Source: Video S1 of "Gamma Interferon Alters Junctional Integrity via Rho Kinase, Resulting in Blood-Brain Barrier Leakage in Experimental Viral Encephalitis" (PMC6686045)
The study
The authors study the blood-brain barrier during viral encephalitis, using newborn mice infected with reovirus and cultured mouse brain endothelial cells (bEnd.3 line). In culture they test what interferon-gamma and Rho kinase (ROCK) activity do to the cells.

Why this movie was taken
It is the vehicle (DMSO) control for live imaging of actin; companion movies show cells given interferon-gamma with or without a ROCK inhibitor. Cells were plated confluent, treated with vehicle for 24 h, then put in fresh medium with vehicle and SiR-Actin, a live stain for the actin cytoskeleton (white). Confocal imaging, one image every 3 min for 36 min. Three separate samples are filmed; the labels run from "Vehicle #1, 0mins" in the first frame to "Vehicle #3, 36mins" in the last, so the samples appear to play one after another, with the clock presumably restarting for each. A change of sample is a cut, not cell movement. Scale bar 50 µm.

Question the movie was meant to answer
How do the actin cytoskeleton and the contacts between cells behave over 36 min in vehicle-treated cells?

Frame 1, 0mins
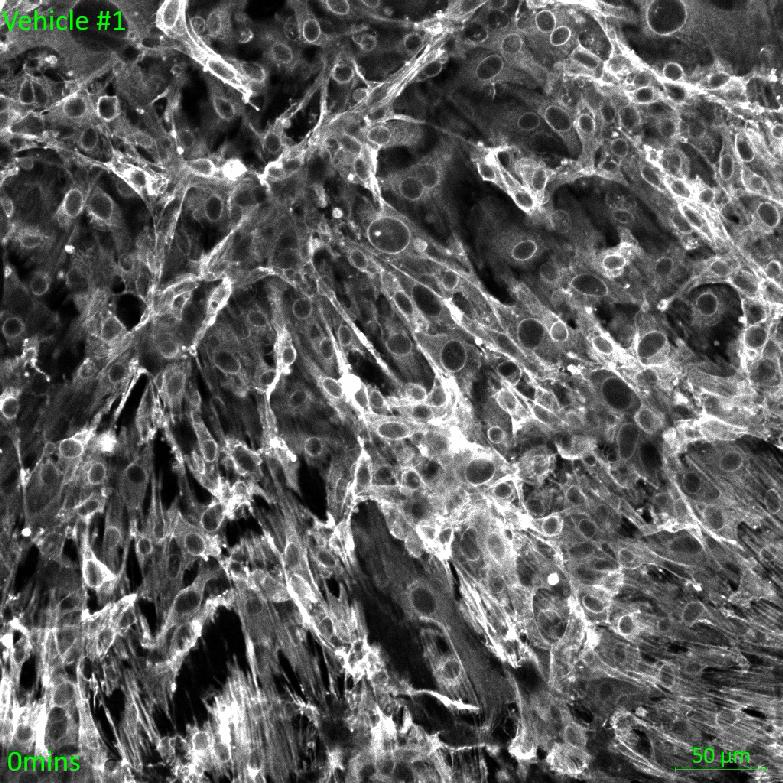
Brain endothelial cells line vessels as a sheet whose barrier depends on sealed cell-cell contacts. In endothelium generally, VE-cadherin and tight-junction proteins couple through adaptors to cortical actin, which steadies the contacts. RhoA acting through ROCK raises myosin II activity and favours stress fibres that can pull contacts apart. The companion movies test whether interferon-gamma drives this contractile route; this vehicle control shows how much actin and contacts move without it.

At the start, these bEnd.3 cells form a crowded, uneven layer rather than a uniform cobblestone. Many are spindle-shaped and packed into streams, where SiR-Actin is strong along cell edges and in thick cables running past several nuclei, probably bundled cortices of aligned or overlapping cells. Elsewhere, parallel stress fibres cross broad, flat cells, so some contractile actin already exists without cytokine. Nuclei exclude the stain and are outlined by signal around them, which could be perinuclear actin or background dye.

Dark slits and larger spaces interrupt the sheet, especially among the stress-fibre-rich cells. Some dark areas contain nuclei, so they are thin or weakly stained cells; others look empty and may be true gaps, though one optical plane cannot prove it. Whether these spaces widen, close or hold steady is what the next 36 min can show.

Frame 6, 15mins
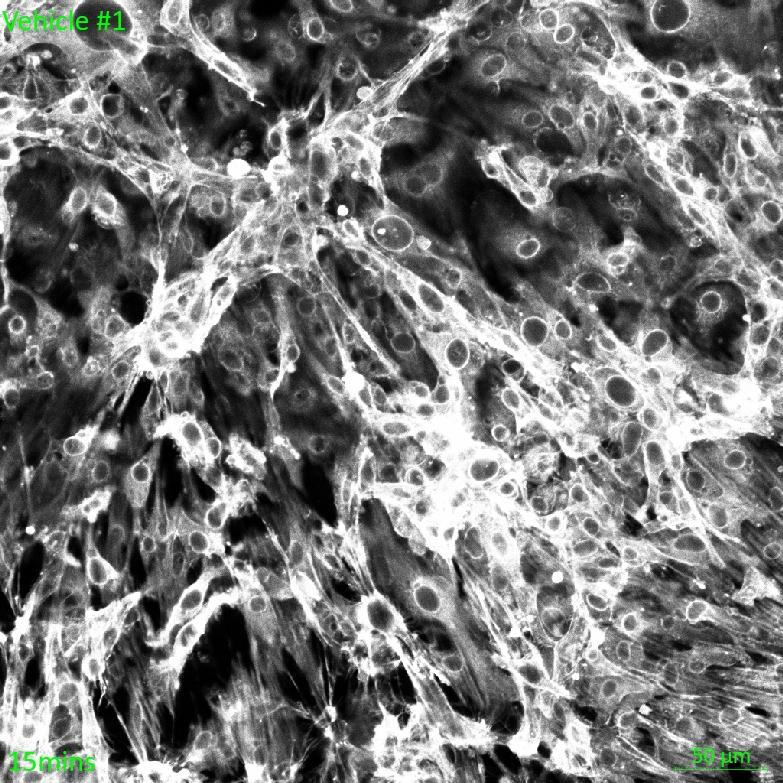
Even without cytokine, individual cells contract within minutes while most neighbours hold their places. The clearest case lies along the broad, flat cell among the stress-fibre-rich cells. At 0 min its dark flank looks like a thin, weakly stained cell, ending in a bright actin arc. From 6 min the arc pulls back and breaks up, the dark area shrinks, and by 12-15 min a nucleus-sized dark oval stands there in a thick actin rim, tied to nearby cells by bright strands. The flat cell's main nucleus barely moves, so the best reading is that a spread cell retracts into a compact, actin-rich body, uncovering what lay beneath, rather than that a neighbour crawls in. A small slit beside it, already open at 0 min, lengthens as the cell draws in and then partly fills, while the larger dark space farther along persists.

Cells in the streams also look more tightly bundled: the lower node gains about 40% in SiR-Actin relative to the rest of the field by 15 min, perhaps from basal actomyosin tension. After a dip at 3 min the signal climbs almost everywhere, including around nuclei, which fits continued dye uptake better than new actin assembly. Brightness alone therefore cannot be read as increasing contractility.

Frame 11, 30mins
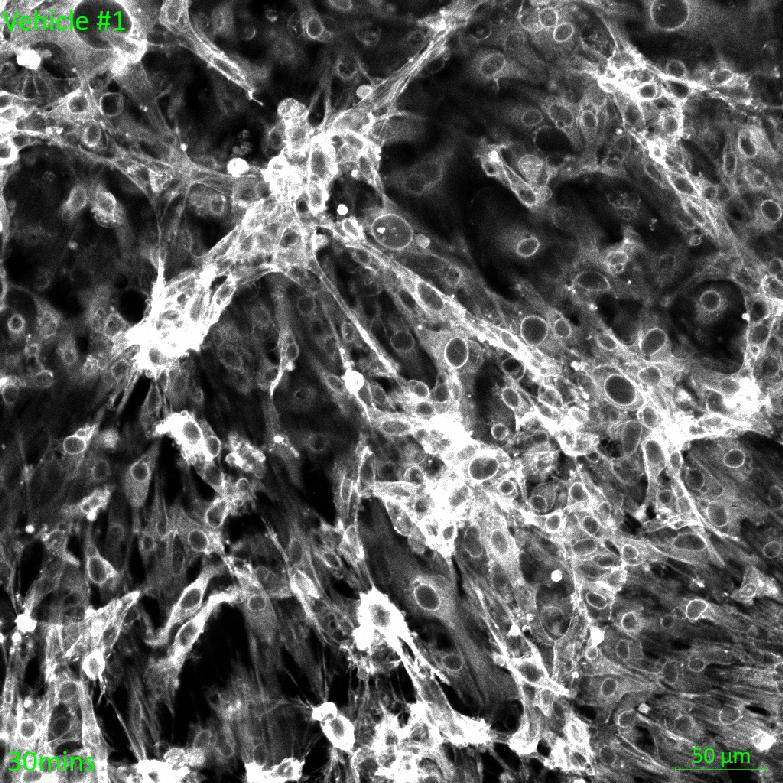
The sheet keeps its overall architecture, but cells at its crowded nodes seem to be rounding or piling up while their flat neighbours stay put. Where several streams meet, a rounded cell or large bleb bulges from the cluster by about 21 min and persists. Both nodes keep gaining SiR-Actin relative to the field, the upper one faster in this interval, reaching about twice the field's median by 30 min. The contracted cell beside the broad flat cell becomes a solid actin-rich mass, and near the lower edge another compact, bright cell body forms abruptly by 24 min, pulling on strands that radiate to its neighbours. Local cortical contraction is a plausible cause. An upward focus drift could also reveal raised cells at the nodes, but it explains less well the single cells that compact while their neighbours do not change.

The dimming is different: signal falls by about 15% at 18 min and again at 30 min, to the same degree from one side of the field to the other. Such uniform steps point to image acquisition or display rather than actin loss. The large dark spaces and most cell borders hold, giving no sign of sheet-wide contact rupture without interferon-gamma.

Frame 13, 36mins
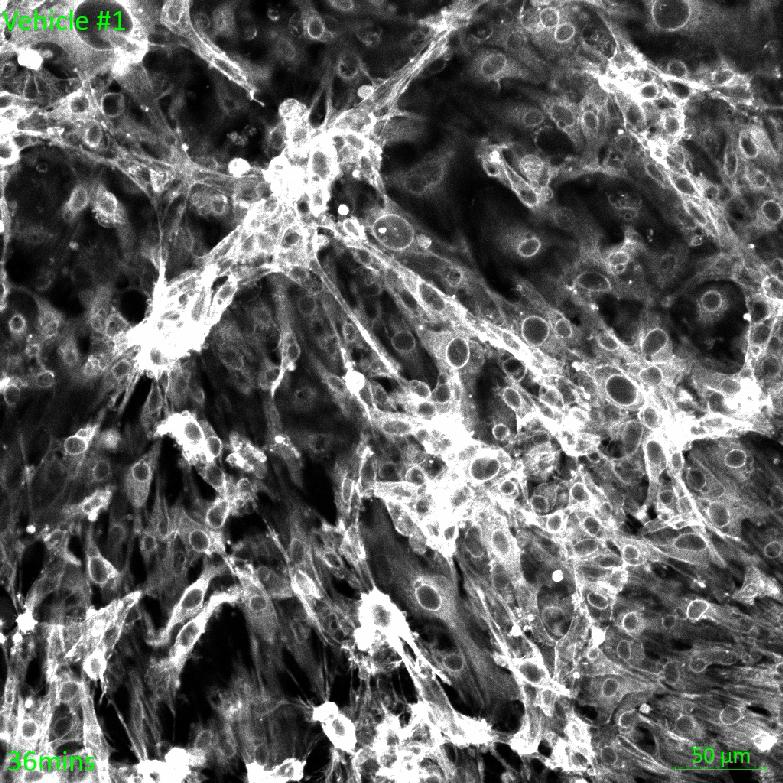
The layer holds still over its last 6 min: no cell clearly changes neighbours, and the large dark spaces, the rounded cell or bleb on the upper node, the compacted cells and the cables between nodes all persist. The nodes also stop densifying; their SiR-Actin stays at about twice the field's median, after gaining steadily before. Thin actin-rich strands still tether the lower node to the flat cells beneath it, with the slits between them neither clearly widening nor closing. Cables that keep their length and position suggest that tension in the streams is roughly balanced by adhesion to neighbours and substrate, although actin can turn over inside a cable without changing its shape.

SiR-Actin rises by only about 6% at 33 min, alike in nodes and flat cells, and is then level, so it reports no change in any one group of cells. In this sample, vehicle-treated cells adjust their edges, and a few contract into compact bodies, without progressive opening of the sheet.

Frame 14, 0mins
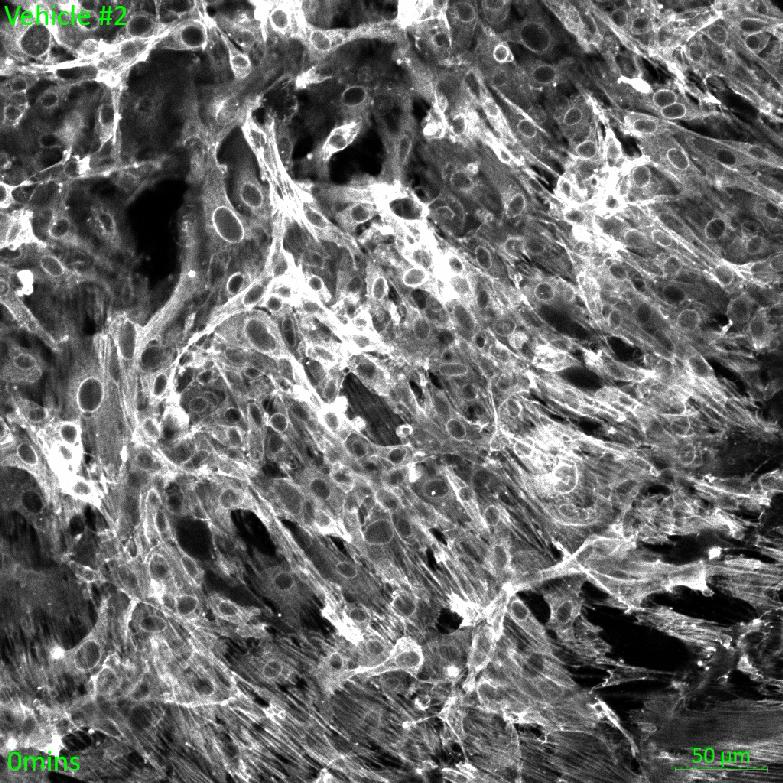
This is a second, independent vehicle sample with the clock restarted, so none of the difference from the last frame is cell movement. These cells share a strong stress-fibre alignment: long parallel bundles run diagonally across many neighbouring flat cells, suggesting that tension is coordinated across the layer, probably through contacts and shared substrate adhesion. Brightly stained cables still branch between crowded clusters, but the layer looks less dominated by dense nodes than the first sample.

Many of the dark patches are lens-shaped and lie along the fibres. The blackest may be slits between cells, as expected if cells part more easily side to side than along their tension axis; the greyer ones could as well be nuclei or weakly stained, spindle-shaped cells. The dark patch below the central cables contains faint parallel fibres, so it is a thin cell rather than a hole; larger black spaces near the lower right edge, crossed by thin actin strands, are better candidates for true gaps. Stress fibres and apparent gaps therefore exist without added interferon-gamma, and the test is whether they change.

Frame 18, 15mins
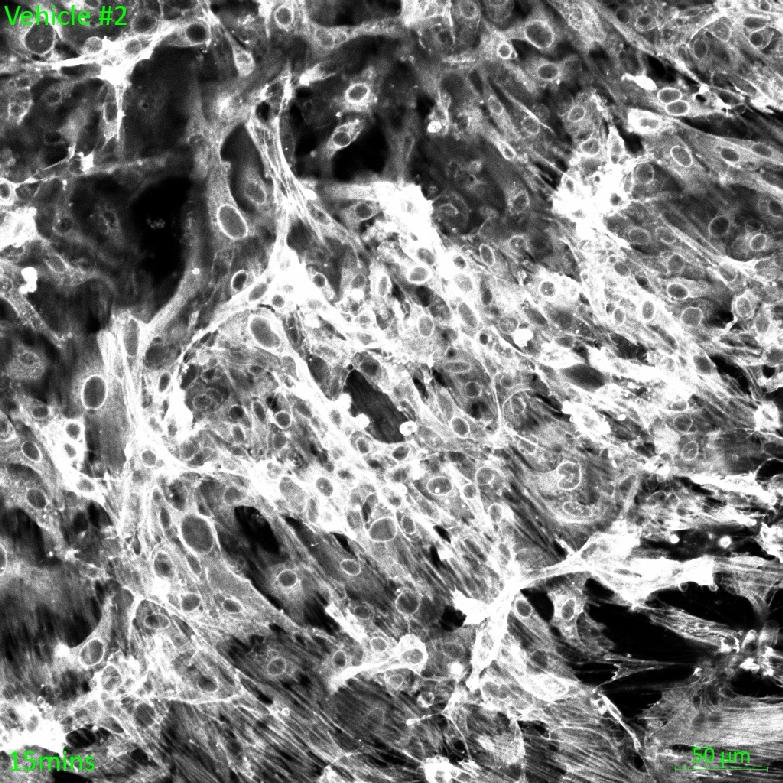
These cells keep their shared alignment and most of their neighbours, but a few contract and one gap widens. Between the aligned fibres near the lens-shaped patches, a thin dark area grows ragged actin edges by 12 min and is a compact, actin-rich body by 15 min, the same course as the contracting cell in the first sample. A smaller round body nearby is distinct by 3 min and persists. In a flat cell beside the branching cable, the dense actin haze around the nucleus fades by 6 min, opposite to the general trend, so it may be local disassembly or a change of plane.

At the lower right, the black space just beneath the branching cable grows by roughly a fifth in area by 15 min, although overall signal rises. The fibrous sheet bounding its far side is drawn into a narrow stalk by 12 min, held by stretched strands, and bright actin clumps gather at the stalk's foot. Tension is therefore outpulling adhesion here, while the larger space beside it changes little.

SiR-Actin rises broadly, as in the first sample, fitting dye uptake. Nuclear outlines also sharpen, suggesting a slightly higher focal plane.

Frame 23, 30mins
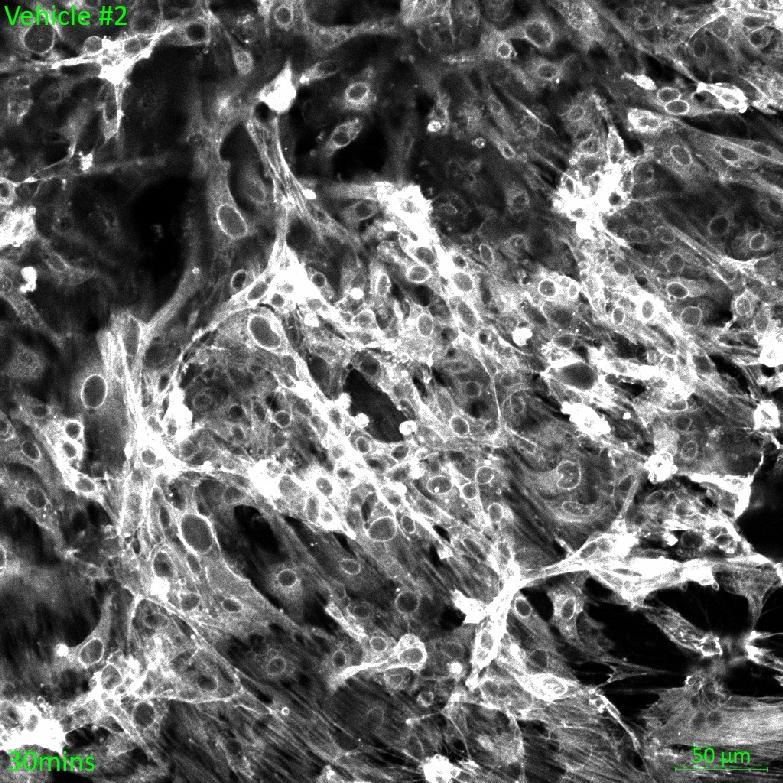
A true local break opens here without interferon-gamma: cells at the right edge of the field, just above the branching cable, lose contact with what lay beyond them and recoil. The small dark pocket at that edge widens by 21 min and is broad by 24 min, bounded by a concave, actin-rich edge strung between anchored corners; the edge smooths and the space reaches its final size by about 30 min. Fast retraction followed by a hold suggests that tension outran adhesion at one site and was then rebalanced, though cells outside the field may have pulled. Below, the actin clumps at the foot of the stalk gather by 24 min into a star-shaped focus with strands radiating from it, probably a contracting cell, and the gaps around it clear further.

At the top of the branching cable, a fine mesh of actin filaments, already condensing by 15 min, closes into a compact, actin-rich body by 18 min, another contracting or rounding cell. Elsewhere fibres and neighbours hold. Dimming begins abruptly at one level partway down the 27-min scan and is uniform below it, so it reflects imaging, not actin loss.

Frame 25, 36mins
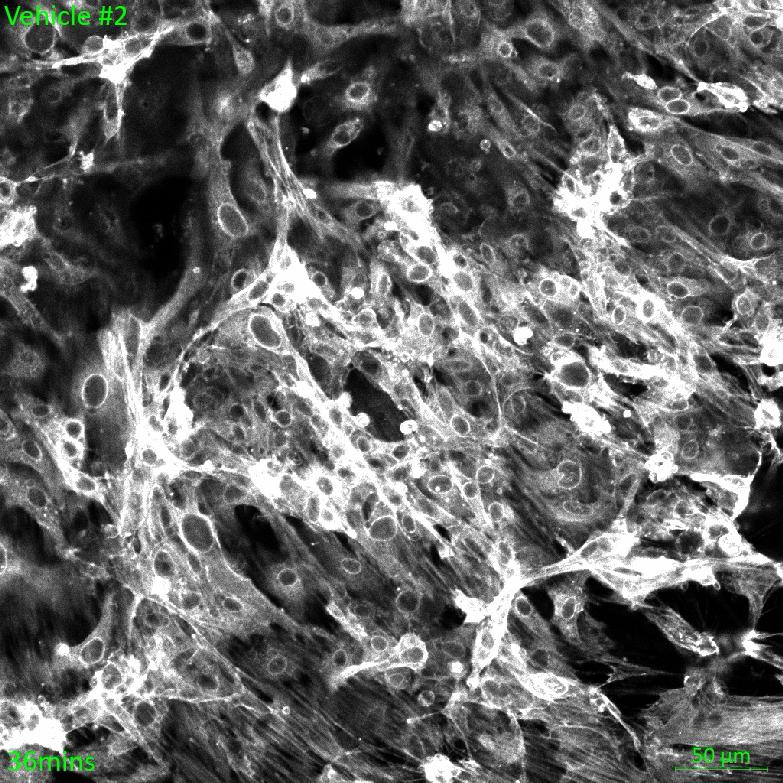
The cells beside the break have settled into a hold: the concave, actin-rich edge stays strung between the same corners, and it neither recoils further nor advances to reseal. The star-shaped focus keeps its radiating strands, and the spaces around it stay open at the same size. The earlier failure therefore did not spread along the sheet, probably because adhesion at the anchored corners now carries the tension, but six minutes is too short to judge repair.

Smaller rearrangements continue. Just inside the torn region, a compact, rounded actin-rich body becomes prominent by 36 min, perhaps a cell rounding after losing its attachments. Farther up, a pointed dark oval shortens and rounds at each image, within a thickening actin rim, while a black slit beside it lengthens. A dark, nucleus-sized centre inside an actin ring is what the contracting cells elsewhere looked like, so this is probably another cell drawing in and parting from its neighbour, although a gap closing inward is not excluded.

Elsewhere fibres and neighbours hold, and overall SiR-Actin is level over these 6 min.

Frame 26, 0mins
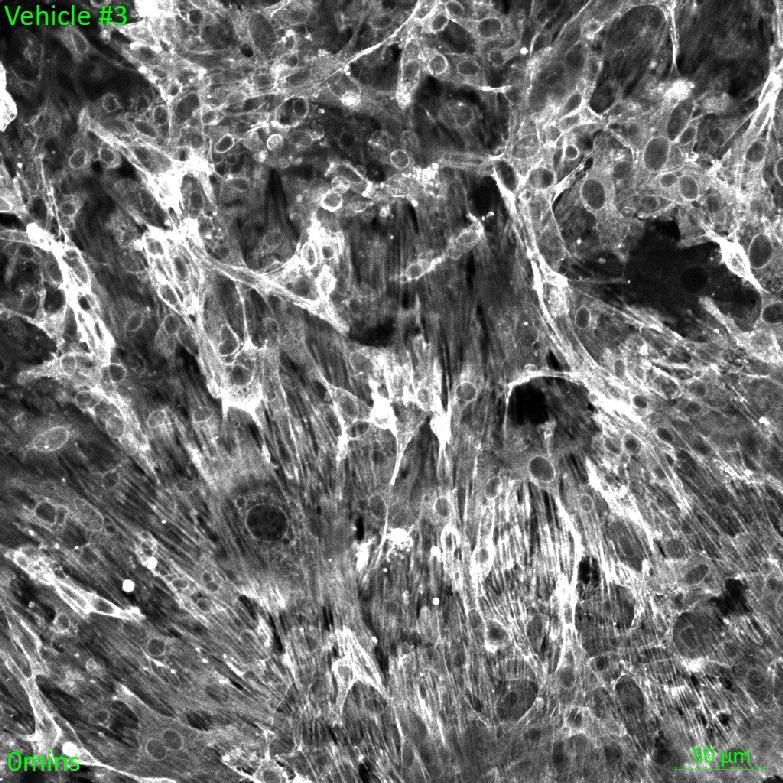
This is a third vehicle sample with the clock restarted, so nothing here has moved from the last frame. Its broad, flat cells carry the most extensive stress fibres so far, fanning through the lower half in near-parallel bundles across many neighbours. Contractile-type actin is thus a baseline feature of these cultures without added interferon-gamma, although a more basal focal plane could exaggerate it.

Above or among these flat cells, narrower cells form branching, actin-rich cables. Several have concave edges between pointed corners, the shape expected when cortical tension pulls against discrete anchors. Stress fibres continue right up to and beyond some of these edges, so the narrow cells probably overlap a flat layer, and a concave rim need not border a hole.

The large dark area at upper right contains a faint nucleus, so at least part of it is a thin, weakly stained cell. The black space beneath an arched cable near the centre-right is a better gap candidate; whether it widens will test the local balance of tension and adhesion.

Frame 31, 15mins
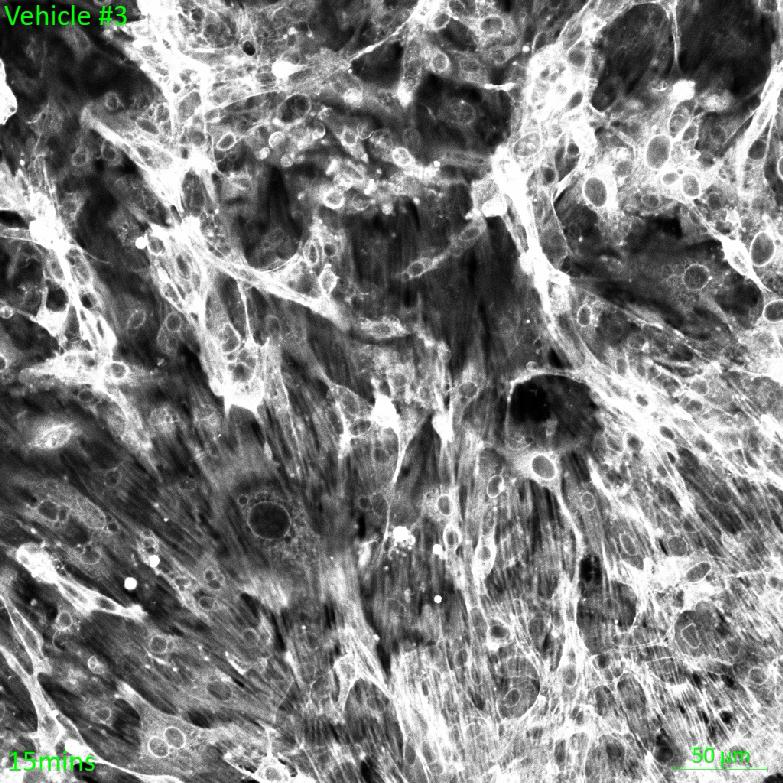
Cells in this third sample also keep their neighbours and cables while remodelling locally, with no new opening. The best gap candidate, beneath the arched cable, stays about the same size, so the arch's tension seems to be held by its anchors.

Other dark areas fill. The large one at upper right gains faint fibres and a clear nuclear rim by 6 min, confirming a weakly stained cell. The small dark patch at lower right is still open at 6 min and mostly crossed by fibres at 9 min; spreading neighbours could have closed a gap, but dye reaching a thin cell is as likely. At the upper junction of the central cable, a dark pocket fills by 9 min and a rounded, actin-rich body stands there by 12 min, perhaps a bleb or a contracting cell. The crowded cluster just above it becomes a dense, actin-rich mass over the same minutes, as the nodes of the first sample did.

Thick stress fibres in the central flat cells become less distinct as nuclear outlines sharpen. A rising focal plane, plus dye uptake, explains both more simply than fibre disassembly, which cannot be excluded.

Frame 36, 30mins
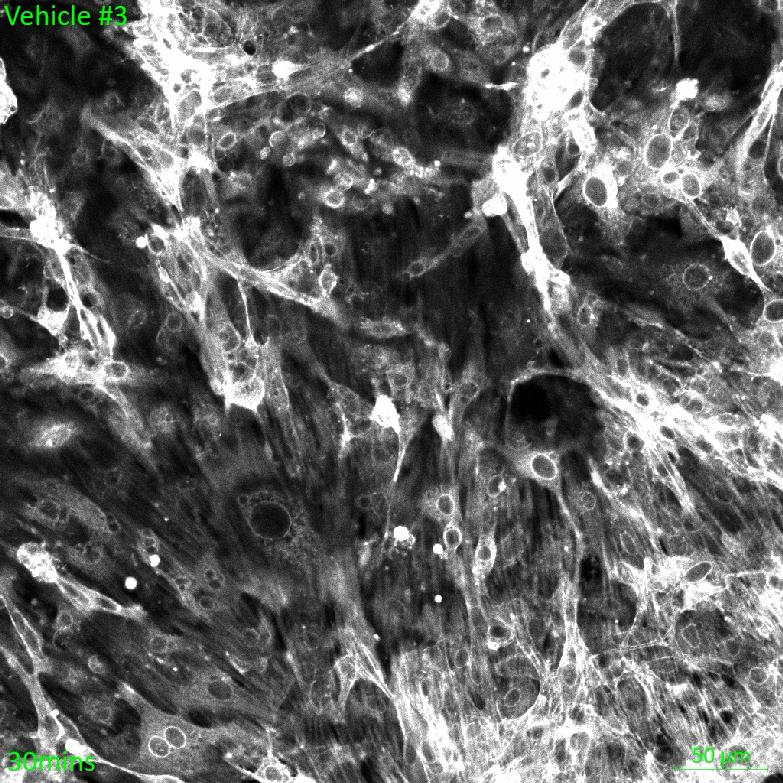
The cells of this third sample hold a near-steady mechanical state: cables keep their anchors, neighbours stay together and no new break opens. Beneath the arched cable the concave rim neither recoils nor advances. I should narrow my earlier gap call there, because faint texture covers much of that dark space, so a thin cell probably floors it and only the blackest pocket under the arch remains a gap candidate.

Local compaction continues. Among the central flat cells, a patchy, blebbed actin-rich body becomes rounder and denser by about 24 min as a streak beside it fades, suggesting a small cell or fragment retracting. The crowded cluster atop the right-hand cable also looks more solid still by 30 min, perhaps from cortical contraction or raised cells entering the focal plane.

Flat cells and their stress fibres dim mainly in one step at 27 min, by about 13% across the whole field, without changing layout. The second sample dimmed partway through its 27-min scan and the first only at its next image. That order suggests one change of imaging settings while the three samples were scanned in turn, so the dimming is not actin disassembly.

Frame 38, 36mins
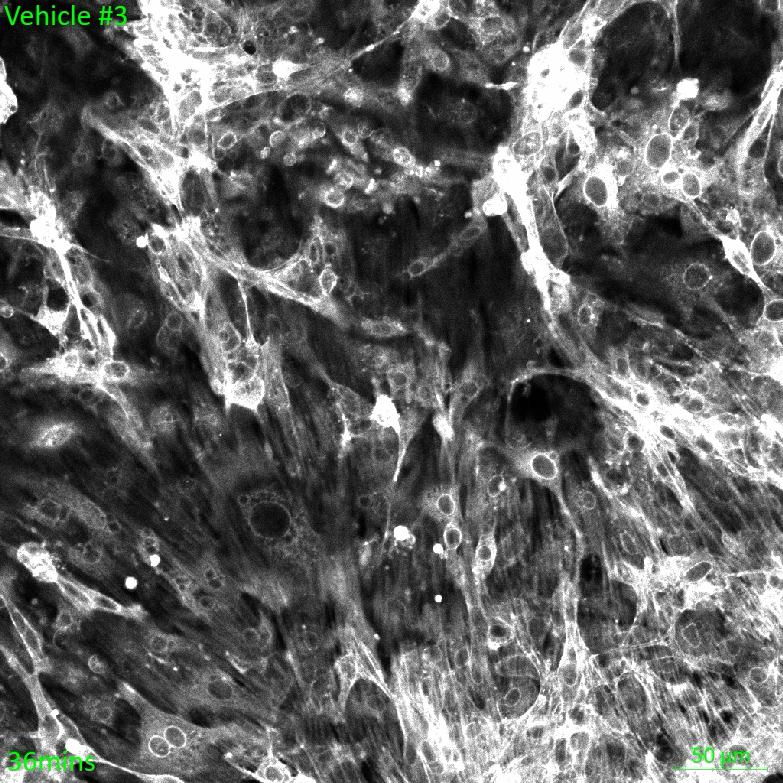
The cells of this third sample end their 36 min in the same near-steady state, with no cell changing neighbours and no contact opening over the last 6 min. The arched cable keeps its anchors and curve, and the cables around the large, weakly stained cell stay in place, so contractile tension still appears balanced by adhesion. The blackest pocket beneath the arch keeps its outline. In the last image alone a small actin-rich speck appears inside it next to the cable, possibly a bleb or a first protrusion from the cable cell; one image cannot tell.

The compact actin-rich body among the central flat cells persists without rounding further. SiR-Actin is level throughout these 6 min and the fibres keep their layout, so the lower signal reached by 30 min is neither recovering nor falling further.

Across the three samples, vehicle-treated cells maintain stress fibres and remodel locally, with one clear break and one widening gap in the second. Stress fibres alone therefore do not imply progressive sheet opening, though actin imaging cannot show whether the junctions are sealed.

